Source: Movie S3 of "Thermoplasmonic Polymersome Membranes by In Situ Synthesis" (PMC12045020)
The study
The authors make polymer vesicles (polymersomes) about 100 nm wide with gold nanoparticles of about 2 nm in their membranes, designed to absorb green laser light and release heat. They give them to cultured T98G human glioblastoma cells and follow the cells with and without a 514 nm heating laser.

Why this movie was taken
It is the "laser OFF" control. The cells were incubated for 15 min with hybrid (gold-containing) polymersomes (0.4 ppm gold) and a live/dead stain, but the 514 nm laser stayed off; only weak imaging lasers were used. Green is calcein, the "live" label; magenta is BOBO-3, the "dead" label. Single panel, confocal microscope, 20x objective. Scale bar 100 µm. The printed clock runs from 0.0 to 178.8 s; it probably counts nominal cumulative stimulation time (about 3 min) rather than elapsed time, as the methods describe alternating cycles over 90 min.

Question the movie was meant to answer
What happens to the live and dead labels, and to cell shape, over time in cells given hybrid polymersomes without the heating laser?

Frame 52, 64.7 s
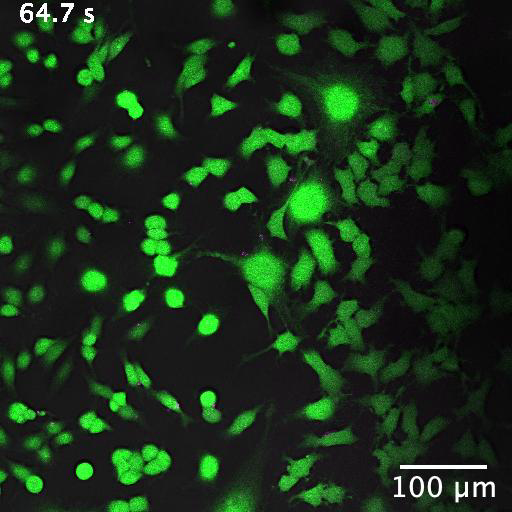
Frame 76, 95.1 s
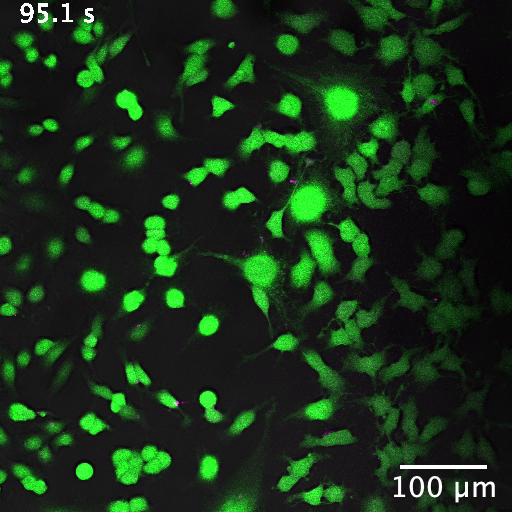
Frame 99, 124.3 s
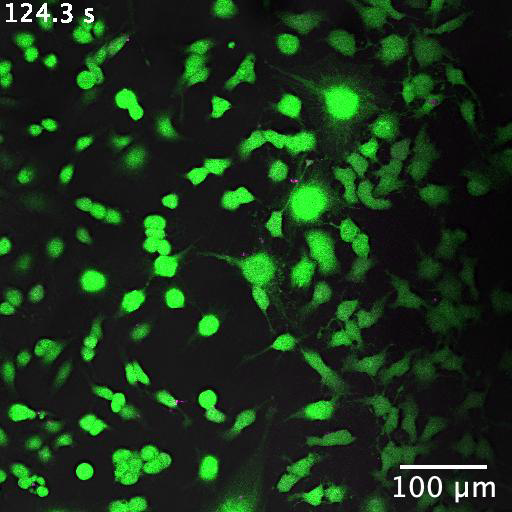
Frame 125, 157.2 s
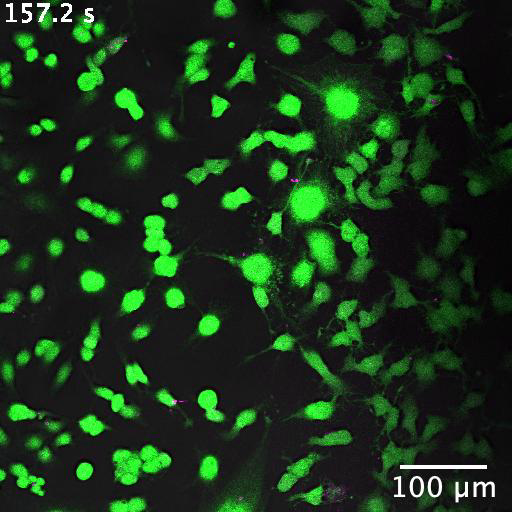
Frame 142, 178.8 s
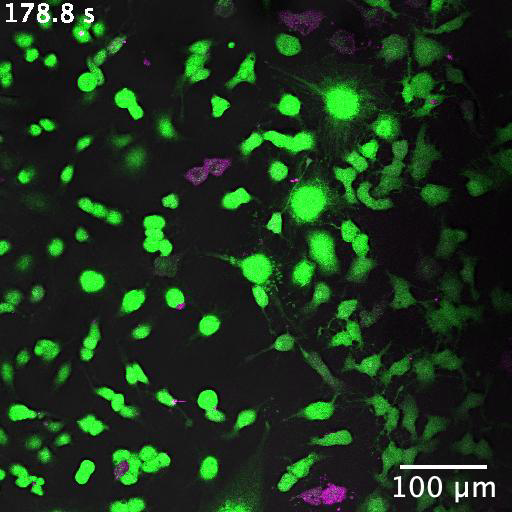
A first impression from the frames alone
A cell furrows as if dividing, then breaks into many sealed calcein-filled lobes with a BOBO-3 spot at the former cleavage site. Frames show: a sphere lengthens, pinches into two similar lobes by frame 76, then forms several smaller rounded lobes by about frames 85-99. The lobes stay calcein-bright to the end, with a persistent BOBO-3 spot between them. Established: blebbing occurs in late cytokinesis but normally resolves as daughters re-spread, and apoptotic bodies can stay sealed and keep calcein. Inference: a division that failed and passed into apoptosis, or a multipolar division of a polyploid cell. A failed division would mean the live label counts a dying cell as several live ones. A multipolar division would mean the lobes are daughters. The control's 'live' score is doubtful here either way.

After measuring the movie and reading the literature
A dividing cell turns into lasting lobes
In the unheated control, one round tumour cell pinches into two equal halves and within minutes becomes a cluster of rounded lobes that keep the "live" stain to the end, mostly formed from one half.

What cannot be tested comes first. The movie has no chromatin, caspase or annexin label, so death, DNA content and completed abscission stay unknown. A test of whether the lobes are detached came out against separate pieces. This is one cell in one movie.

What is seen is clear. A round cell at the lower left of the laser-off control stays round for about 40 min, lengthens from about frame 65 and furrows by frame 76. By frame 84 it has two nearly equal lobes, 177 and 182 pixels. Within minutes the lower-right half becomes lobed: a bud grows from 25 to 60 pixels while its parent shrinks from 158 to 98. The left half changes less, although it may have given a small middle lobe. The cluster then changes little over the last 13 min and keeps its calcein. Drift and repeated frames are excluded.

The first reader's "many sealed lobes" needs narrowing. Green stays high between the two right-hand lobes, and from frame 95 the two halves again form one object at moderate thresholds, although a dark gap persists on the lower side. Contact, overlap and partial re-joining look the same at this resolution. The magenta spot is real and appears after the furrow, but similar specks sit on undivided cells, so it does not identify a chromosome bridge.

I know of two furrowing cells here, and one of the two becomes lobed. The other furrows smoothly, but the movie ends before its daughters part. I saw no cleavage in the frames viewed of the two other cell movies, so repetition is not testable. An automated scan missed the cell in question, so its negatives do not count.

I still favour apoptosis-like blebbing after a bipolar cleavage, at about 45%. Long-lived blebbing of living daughters is close behind at 30%; tripolar division and partly failed cytokinesis are less likely.

The source paper reports blebbing and apoptotic bodies in heated cells, and a 13% laser-off mortality, but shows this field only at its start and end; Figures S17 and S19 add nothing on division. The nearest opened paper describes apoptosis hours after failed cytokinesis. What is left as new is one early, unexplained event. Nothing ties it to the particles, and one cell would barely change the published score.

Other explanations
1. Strong, long-lived blebbing or reshaping of living daughters: about 30% (raised). For: lobes stay connected in the image, calcein kept, onset within minutes of the furrow. Against: no retraction or re-spreading by the end.
2. Tripolar or multipolar division: about 12%. For: three main regions at the end, second constriction 4-8 frames after the first. Against: first furrow equal; third lobe buds from 25 to 60 px; the mother, about 17-18 px (20 µm), is no larger than B. No nuclear label.
3. Cytokinesis that fails by partial re-joining, with or without death: about 10%. For: one object again at thresholds 110-140 from frame 95. Against: the direct left to lower-right gap stays dark (21-34).
4. Artefact (drift, neighbours meeting): about 3%; against: checks.
Magenta spot: leaked nucleic acid, trapped chromatin or stained debris, not separable. Magenta specks also sit on undivided cells; 3-6 in the field at frames 1-110.
Cause (particles, imaging light, spontaneous): untested.

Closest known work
Nearest: PMC3142233 (opened): HeLa cells that fail abscission later die by apoptosis with blebbing and apoptotic bodies. Same: blebbing death linked to division. Differs: the furrow first regresses and death comes about 420 min later; here lobes form within about 5-10 min of the furrow, without a death marker. What is left as new is only this one timing, in a particle-treated T98G cell.
PMC12045020 (source, opened): blebbing and apoptotic bodies with calcein kept, laser on; no division described.
PMC6408333 (opened): loss of IPIP27 gives post-anaphase equatorial blebbing, some with cytokinesis failure; notes natural polar blebbing. Nearest to rivals 1 and 3.
PMC6721694 (opened): heat-induced multipolar division, cytokinesis failure and apoptosis in cancer cells; spontaneous cases are rare. No heating laser here.
PMC10620154 (opened): 488 nm light prolongs mitosis; no death seen in its high-light arm.
PMC10464468 (title and abstract only): silica particles and cytokinesis failure.

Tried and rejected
- Neighbours drifting together, stage drift, repeated frames.
- Green bleed-through for the spot.
- My own first claim that a daughter breaks into detached pieces: withdrawn after the profile test.
- My claim that the left daughter stays wholly intact: narrowed, since it may have budded the middle lobe.
- A systematic scan for long-lived round cells gave 13, 10 and 9 tracks in S3, S2 and S4. It finds B but misses A, which touches a neighbour, and it includes blurred non-mitotic cells, so its negatives do not count and no division rate can be given.
- S2 comparison: four round cells viewed, at least two with a plate-like bar, stayed undivided; no post-furrow comparison.
- S4: a pair of round cells, already paired at frame 1, did not fragment.

